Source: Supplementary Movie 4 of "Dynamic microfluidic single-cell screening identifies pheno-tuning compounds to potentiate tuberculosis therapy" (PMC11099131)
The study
The authors use microfluidics and time-lapse microscopy to look for compounds that change the level and cell-to-cell variation of RecA, a DNA damage response protein, in mycobacteria, and test one of them, M06, together with standard tuberculosis drugs.

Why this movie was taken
It follows one microcolony of a Mycobacterium tuberculosis reporter strain in a microfluidic device at 37 °C. Bacteria first get 7H9 growth medium, then M06 (1.25 µg/mL) for 2 days, then M06 plus isoniazid (INH, 0.2 µg/mL) for 2 more days, then drug-free medium. A companion movie shows INH alone. Single merged panel; going by the paper's matching figure, blue is phase contrast, red is constitutive cytosolic GFP and cyan is RecA-mCherry (the movie legend does not give colours). The last frame, labelled DRAQ7, shows a dye marking permeabilized bacilli, apparently in yellow. One image every 3 h; printed clock in hours, from 0 h. Scale bar 5 µm.

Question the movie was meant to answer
How do the growth, RecA signal and fate of individual bacilli change, if at all, across the successive medium and drug stages?

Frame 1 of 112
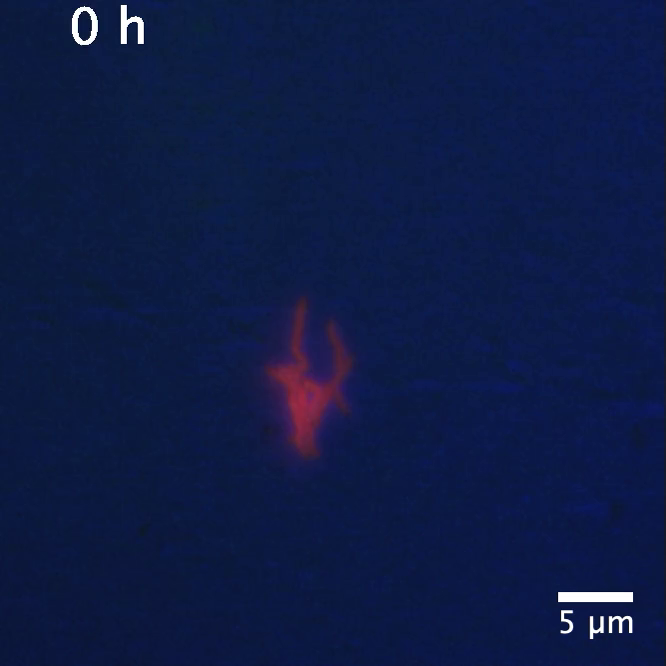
A small microcolony of Mycobacterium tuberculosis, probably about a dozen bacilli, sits in the device at the start of the medium stage. From other work, these rods lengthen by inserting new wall at their poles, take most of a day or longer to divide, and separate abruptly, so sisters often stay joined at an angle. The bent, V-shaped arrangement of slender rods projecting from a dense clump, about 11 µm from end to end, fits that habit, with the waxy mycolic-acid envelope probably helping them cling together.

The bacilli carry constitutive cytosolic GFP, which reports that a cell still holds and makes protein, and RecA-mCherry. RecA binds single-stranded DNA, drives recombinational repair and triggers the SOS response, so its level tracks DNA stress and can differ between sisters. The experiment will ask whether M06 changes that level and whether it alters how cells fare under isoniazid, a prodrug that KatG activates to block mycolic acid synthesis by InhA.

For now the bacilli look intact: every visible rod retains GFP, brighter in the clump mostly because cells overlap there. No distinct RecA-mCherry signal stands out, consistent with low basal RecA and little DNA damage. One frame cannot show whether they are growing.

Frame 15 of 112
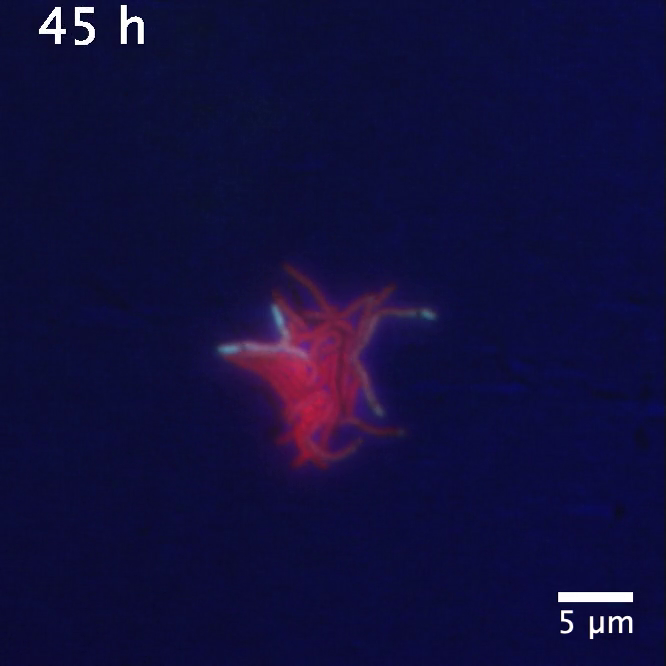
The microcolony is growing: its bacilli elongate and add new rods, and the group now covers about three times its starting area. Rods at the edge lengthen outward and splay apart while their bases stay packed in the clump, as expected from polar growth and cells that cling together. A gain of this size over 45 h means a doubling roughly every 30 h, about one and a half generations, and GFP persists throughout, so the cells are still making and holding protein.

RecA-mCherry rises unevenly and partly in brief pulses. A bright focus sits at one rod tip at 12 h and is gone by 15 h, another flashes at a tip at 27 h, and a lower-edge tip is bright at 33–36 h and fades by 45 h. A neighbouring pair turns strongly RecA-positive by 30 h and stays so, and the two outer rods on the right climb more slowly. Since the frames show no drug label and this is probably still plain medium, some cells may be meeting and repairing spontaneous damage, such as stalled replication forks. The signal is strongest near rod ends, where damaged DNA need not lie; stored or aggregated RecA fusion could also collect there. These RecA-high bacilli keep GFP, and at least one still extends. Bright GFP in the crowded core could mask weaker RecA.

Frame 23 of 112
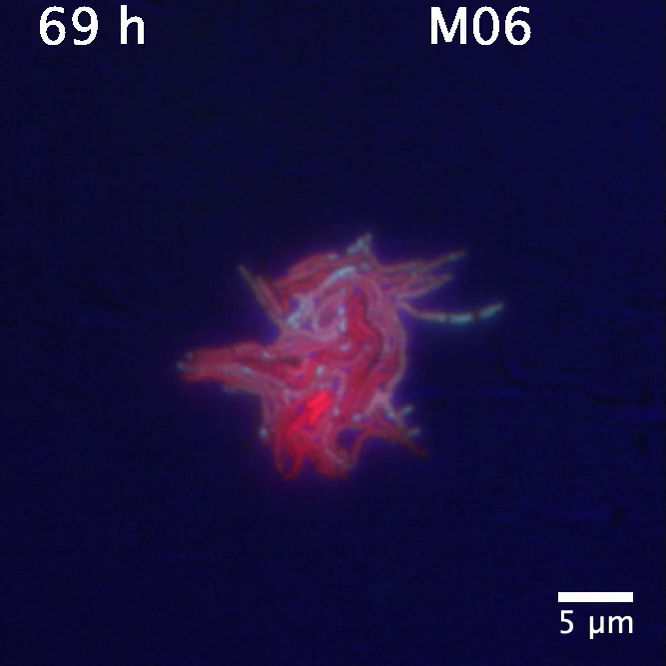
The bacilli keep growing under M06 while RecA rises in many of them. M06 first appears on the label at 57 h, and by 69 h the microcolony has spread to roughly twice its 45 h area, with edge rods extending and GFP retained. Twelve hours of drug is less than one typical generation, so slow growth arrest could still follow.

RecA-mCherry changes little at first, then appears between 60 and 66 h in cells across the colony, as diffuse signal and many small puncta, brightening further by 69 h. This spread differs from the few RecA-high cells seen in medium, and its timing fits a response to M06, possibly DNA damage or stalled forks inducing recA. Puncta could be repair assemblies or aggregated fusion protein. Crowding alone is an unlikely trigger, because the larger companion colony kept RecA low in nearly all its cells after 51 h in medium; spontaneous induction remains possible without a matched untreated colony.

The early RecA-high pair did not stay high: its signal was already falling before M06, probably through dilution by growth or turnover.

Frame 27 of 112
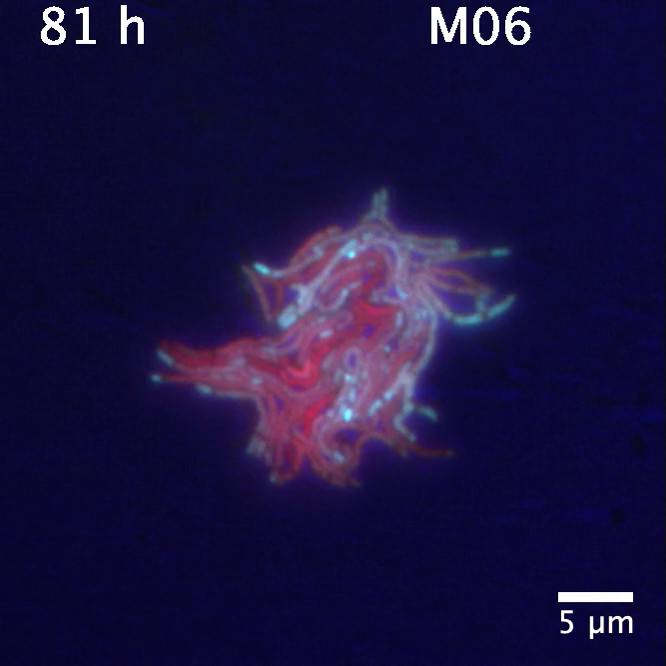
The bacilli are keeping RecA raised under M06 while they continue to grow. By 81 h, a day after the drug label appeared, edge rods have pushed out by up to about 3 µm and the colony covers about a third more area than at 69 h. That implies doubling in roughly 27 h, as fast as in medium, so polar wall synthesis has not visibly slowed.

RecA-mCherry strengthens progressively, now bright over about half of the colony's area, but cells differ: outer rods and a few interior ones gain bright patches, some near poles, while neighbours stay mostly GFP with little RecA. If M06 is provoking this, replication stress or other DNA damage could be inducing recA, with cell-cycle stage or inherited RecA setting each cell's response. Compact bright spots may be repair assemblies or aggregates.

The brightest GFP patch dims abruptly by 72 h, yet rods remain there, so piled cells probably spread out or shifted focus. No lysis is evident, though only DRAQ7 will test envelope integrity.

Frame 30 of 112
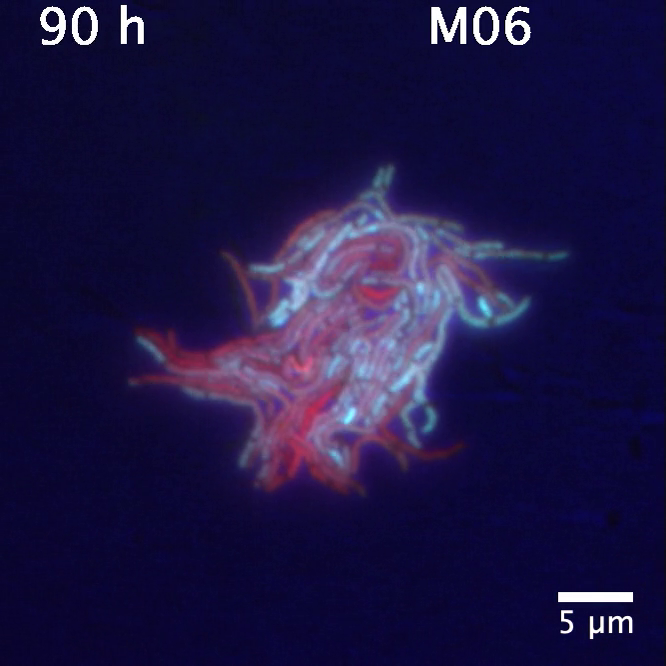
The bacilli keep growing under M06 while RecA expression spreads to more of them, so raised RecA has not yet cost the colony its growth. By 90 h, edge cells have advanced about 1–2 µm on most sides, and one outer file reaches nearly 4 µm farther. That is probably too fast for a single growing pole, so the cells behind it are likely elongating and pushing it outward.

RecA-mCherry now fills longer stretches of many interior rods rather than mainly small spots. Some bright patches fade, including those at two outer rod ends, and one intense focus appears at 84 h and dims by 90 h. Such turnover suggests reversible repair assemblies or dilution and argues against stable aggregates in those cells, though focus shifts could contribute. Cells toward the lower left stay GFP-dominant and RecA-low, so neighbours may share an inherited RecA state. GFP persists across the colony, with no evident lysis.

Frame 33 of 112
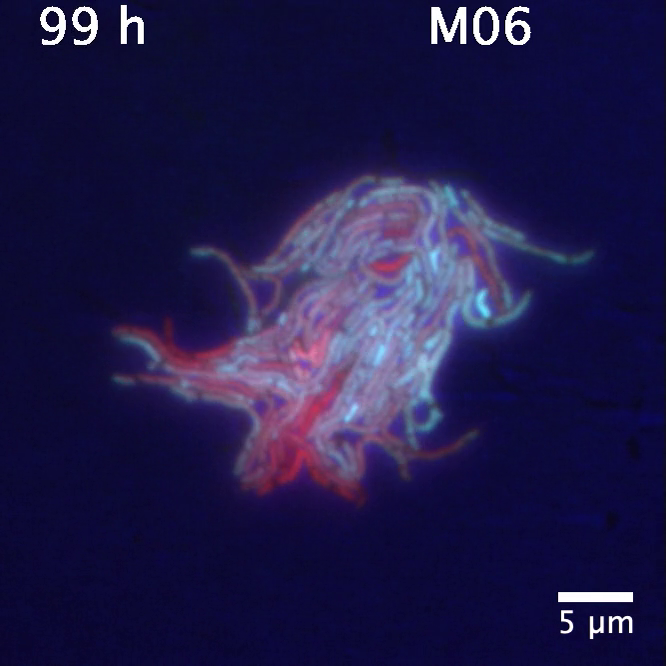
The bacilli are still growing after almost two days of M06, though more slowly, and raised RecA now reaches cells that had lagged. Edge rods have pushed out by about 1–2 µm in 9 h, but the colony's area rises only about 15%, a doubling time near 45 h compared with about 27 h earlier under M06. Slower wall synthesis, from the drug or from crowding, could explain this, and lost or stacked cells would exaggerate it. RecA-mCherry becomes more even through the packed interior and appears in lower files and in a GFP-dominant rod extending from the upper-left edge. This weakens the earlier idea that low-RecA neighbours were held in a stable inherited state; many were probably just slower to induce. A few files remain RecA-low, and one short outer stretch keeps intense RecA throughout, so cells still vary.

The colony also rearranges abruptly. RecA-bright rods lying along the upper-left side vanish by 96 h, and the pair standing at the top loses its fluorescence by 99 h as nearby files reorganise. Growth pressure probably buckled or dislodged these rods. Lysis is possible for the top pair, where a faint phase-dark trace remains, but no ghost cells are clearly resolved.

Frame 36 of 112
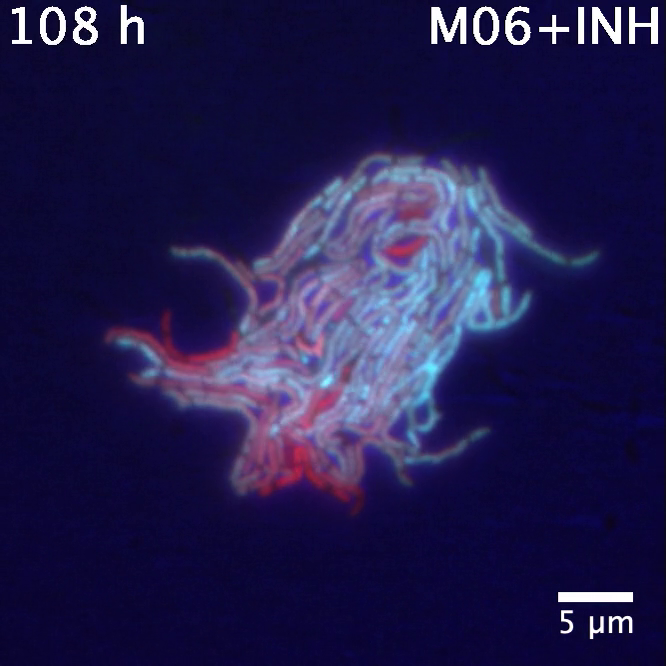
The bacilli enter isoniazid already RecA-induced and still growing, though slowly. M06+INH first appears at 105 h, and over these 9 h the upper and left edges advance by roughly 1–1.5 µm while the area rises only about a tenth, a doubling time of 45–70 h. That slowing began before INH, so M06, crowding or cell loss must account for it. Three hours after the label appears, the colony shows no clear arrest. That fits how INH works: KatG must activate it, and existing mycolic acids can sustain the envelope for a while after InhA is blocked.

RecA-mCherry intensifies along the right flank, around the curved rods and the files below them. This begins by 102 h, so it points to M06 or local history rather than INH. The long rod at lower right also shifts from GFP-dominant toward RecA, though falling GFP could contribute. Several RecA-low patches persist.

A RecA-low file on the upper right disappears between 102 and 105 h, leaving RecA-positive neighbours. Its loss seems too fast for INH killing; lysis under M06 or displacement, perhaps during the medium switch, is likelier. Dark gaps now divide many files into short rods, probably marking septa or cell ends, although sharper focus could reveal them.

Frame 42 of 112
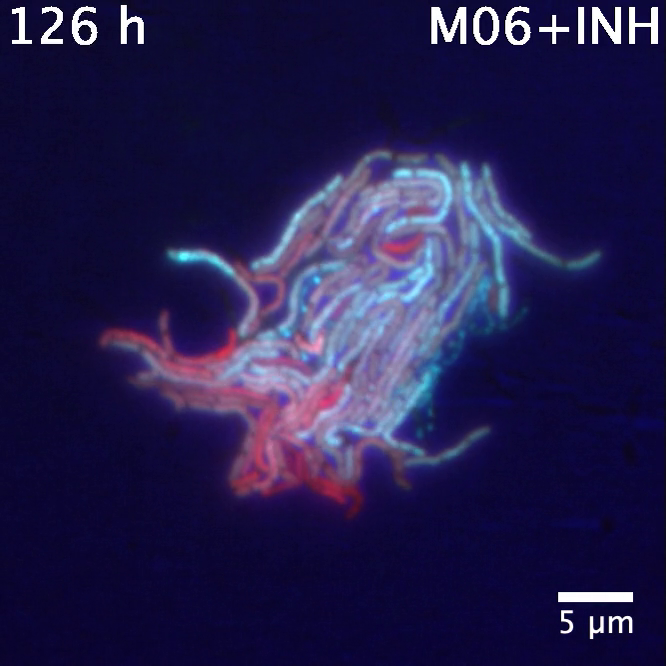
The bacilli have nearly stopped expanding, and some are now lysing, about 12–15 h after INH appeared on the label. Outer rod tips barely advance over 18 h, whereas the edges moved 1–1.5 µm in the previous 9 h, as expected if blocked mycolic acid synthesis stalls polar wall growth.

A small interior group fails first, by 117 h, leaving a gap dotted with RecA-mCherry. By 120 h the strongly RecA-positive rods along the right flank, including the curved ones, have lost their outlines and GFP, leaving RecA-mCherry puncta. The wall probably gave way and soluble GFP escaped, while RecA fusion stayed bound to DNA or debris, or aggregated. Loss of mycolates could explain this, perhaps worsened by M06.

RecA also rises in intact rods, notably the curved file near the top and the upper-left outer rod, which gains a bright tip. High RecA therefore does not mean immediate lysis, though the flank losses hint at greater risk. GFP-dominant lower-left cells persist, but retained GFP shows intactness, not viability.

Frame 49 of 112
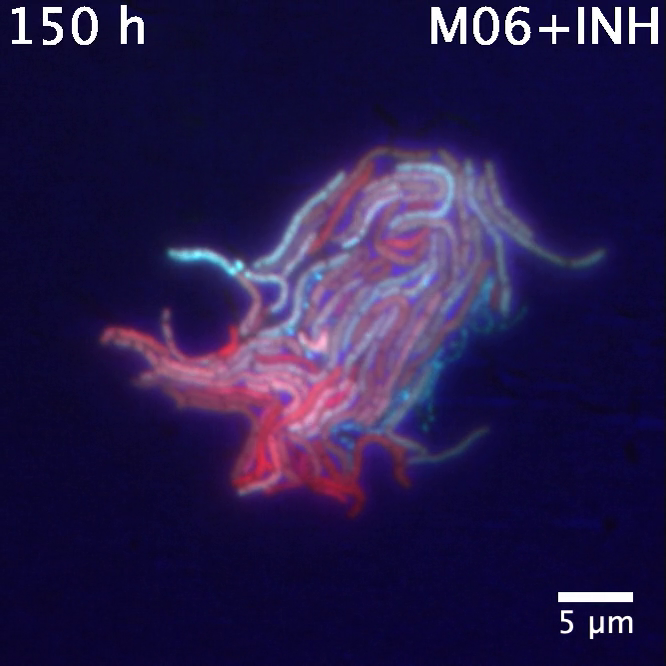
The surviving bacilli stay arrested under M06+INH, with outer tips almost fixed over 24 h, and most lower their RecA rather than raising it. From about 135 h, RecA-mCherry fades through the central files and the right-hand outer rods, while GFP becomes relatively stronger. Without growth, dilution cannot explain this; reduced recA expression with protein turnover is likelier, perhaps because stalled cells replicate less and form fewer damaged forks. General loss of synthesis or bleaching could contribute, but RecA stays high in the upper-left outer rod and rises in the neighbouring looped cell, so the decline is not uniform.

Lysis has slowed but continues. A RecA-bright bent file at the lower edge keeps its outline until 144 h, then collapses into RecA puncta by 147 h. This again links high RecA with risk, although the RecA-high hook near the top survives. Debris from the earlier flank losses persists, suggesting bound or aggregated fusion. GFP-retaining cells may be tolerant or already dead but intact.

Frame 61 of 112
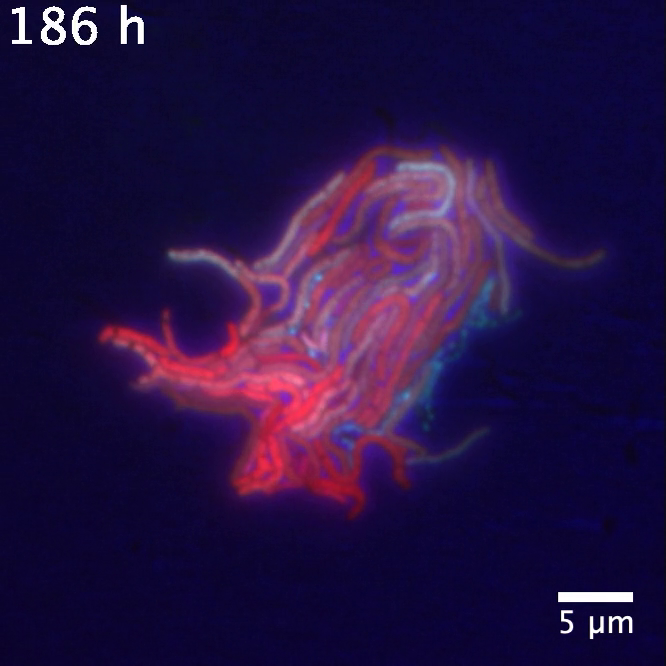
The surviving bacilli remain arrested, and those that held RecA high are now letting it fall. The drug label is last shown at 162 h and gone at 165 h, yet outer tips stay fixed through 186 h. Roughly 20 h without drug is about one generation or less, so these cells may still be rebuilding mycolates, be dormant, or be dead but intact.

RecA-mCherry fades steadily in the upper-left outer rod and the looped cell beside it, so their earlier exception was only a delay. The hook near the top dims least. Because the decline began under M06+INH, drug removal cannot be its sole cause. The puncta in flank debris fade less than these rods, which favours turnover over simple bleaching. GFP brightens in the lower-left cells, suggesting that some non-growing bacilli still make protein.

Killing continues at a low rate. One RecA-positive file left of the hook loses its fluorescence by 153 h, leaving a dark gap. Between 183 and 186 h the short, GFP-bright, RecA-poor cell enclosed by the loop below the hook loses its GFP within one 3 h step while its neighbours stay in place. Lysis is likely in both, so a cell with little RecA and strong GFP is not protected.

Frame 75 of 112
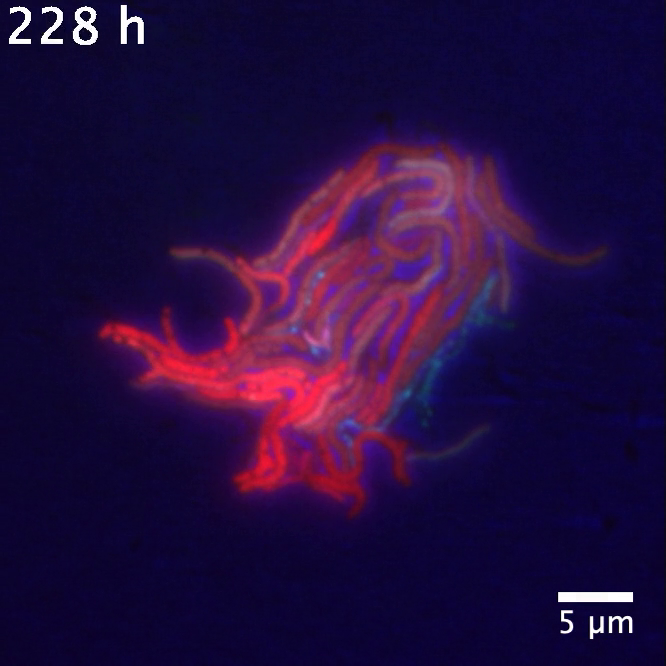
The surviving bacilli remain arrested about 60 h after the drug label disappeared, and a few more appear to be failing. Outer tips have not advanced, although this is long enough for about two generations of the growth seen earlier. Rapid recovery therefore becomes less likely, leaving slow repair, deep dormancy or irreversible damage despite an intact envelope.

RecA-mCherry keeps falling, now even in the hook near the top, leaving most cells GFP-dominant. Without growth to dilute it, protein turnover with little new recA expression is likely. GFP strengthens in the lower-left files and in one rod left of the hook, which suggests continued protein synthesis, though it does not show that they can divide.

Dim interior files beside and below the loop go dark by 192 h, and a dim file beneath the left arm disappears by 204 h. Gaps also widen between other interior files, probably through delayed lysis or collapse. The upper-left outer rod also dims and looks broken by 228 h, perhaps leaking GFP.

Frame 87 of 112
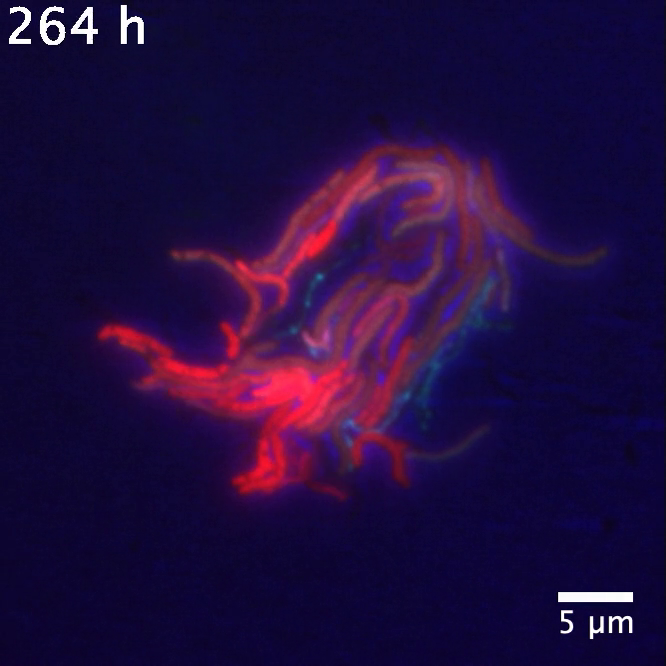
A lineage in the left arm has begun to regrow, about 80–100 h after the drug label disappeared, while delayed death thins the rest of the colony. From about 250 h, slender RecA-poor files with moderate GFP appear along the arm's lower side, and inner files there are pushed outward by almost 1 µm. This needs new wall, so at least one cell has probably restored mycolate synthesis. Bright GFP thickening at the arm's inner end from about 237 h may be the first growth, or GFP accumulating in arrested cells. Elsewhere the outer tips stay fixed, so most survivors are deeply dormant or irreversibly injured.

The interior files left of the hook fail by 234–240 h. RecA-poor, GFP-dominant rods there lose their signal within about 6 h, then a paler neighbour goes, leaving only RecA-mCherry puncta. A short rod on the left arm is gone by 240 h, lower-edge files collapse by 258 h, and one bright file within the left arm goes by 261 h, uncovering the slender new files. Lysis is likeliest, probably from walls weakened under INH that were never repaired, though detachment could explain the edge rods. Because low-RecA cells also die, high RecA does not mark all those at risk.

The loop below the hook fades more gradually, suggesting slow GFP leakage or decay. The upper-left outer rod keeps its GFP, so my suggestion that it was leaking now looks weak.

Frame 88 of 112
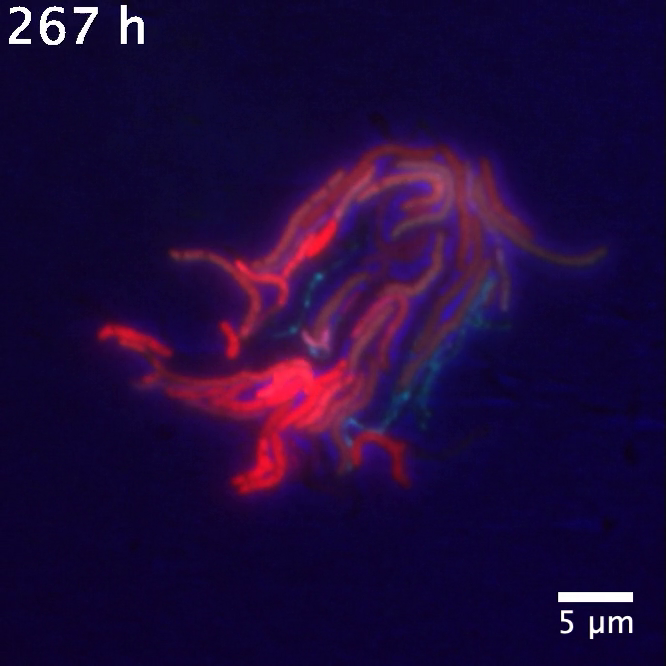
Delayed death speeds up here: within a single 3 h interval, at least five or six bacilli in separate parts of the colony lose their fluorescence. The strongly GFP-positive file along the upper side of the left arm disappears, sparing only its outer end, as do a paler file beside it, a GFP-rich rod next to the flank debris, a short rod at the lower edge and the slender curved rod at lower right.

Sudden envelope failure with GFP escape is likeliest. The curved rod leaves a faint phase-dark trace along its former path, probably a ghost, and survivors away from the left arm barely move, which argues against a general flow disturbance. Detachment remains possible for the other edge rods.

The lost cells were RecA-poor and leave no obvious new RecA-mCherry puncta, whereas older debris persists. Several had bright GFP, so strong GFP did not predict lasting survival. Why they fail together is unclear; walls left unrepaired after INH may be reaching their limit. The slender regrowing files survive. Once the file above them is gone, they and the bright cells at the arm's inner end shift up to about 0.5 µm toward its place, as if their growth had been pressing against it.

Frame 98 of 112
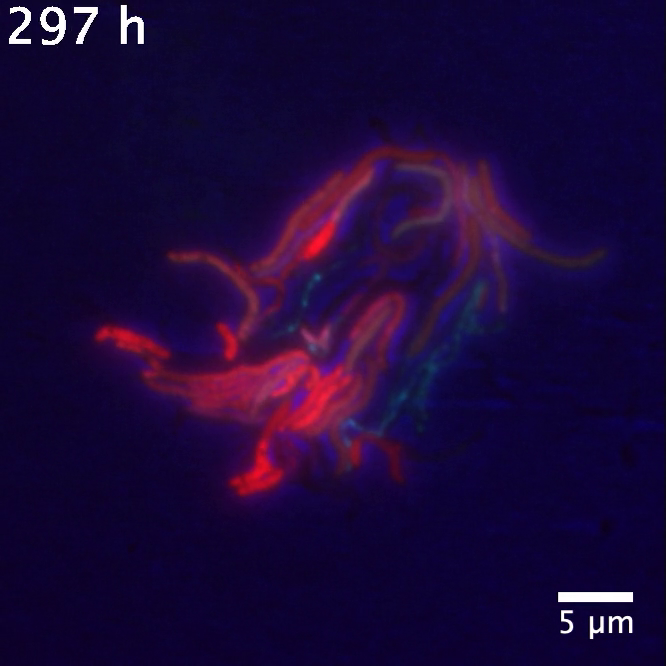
The left-arm lineage keeps growing while the rest of the colony loses bacilli, now mainly from its interior, about 130 h after the drug label disappeared. The few slender files seen at 267 h become a dense sheet by 291–297 h, filling the gaps between them and the space left by failed neighbours, so the arm's outline widens by under 1 µm. Packing this dense implies elongation and division. RecA-mCherry, low when regrowth began, rises from 279 h in a file along the new growth, peaks near 291 h at the sheet's inner end and is fading by 297 h, perhaps as restarted replication meets damage.

Elsewhere, the GFP-retaining inner file of the top hook fails by 273 h, the paler central rods by 282 h, and the file linking the loop to the right side by 288 h. Phase-dark outlines remain where several of these cells lay, so they probably lost GFP through lysis in place rather than detachment.

GFP-rich cells are not spared. Part of the dense lower-left clump and one limb of the rods protruding below it are lost by 282 h, exposing an arched bacillus. The arch dims by 297 h but keeps its outline, so focus or overlying cells could explain that. A forked rod near the upper-left files dims too. No new RecA-mCherry puncta mark these deaths, as expected if RecA had already fallen.

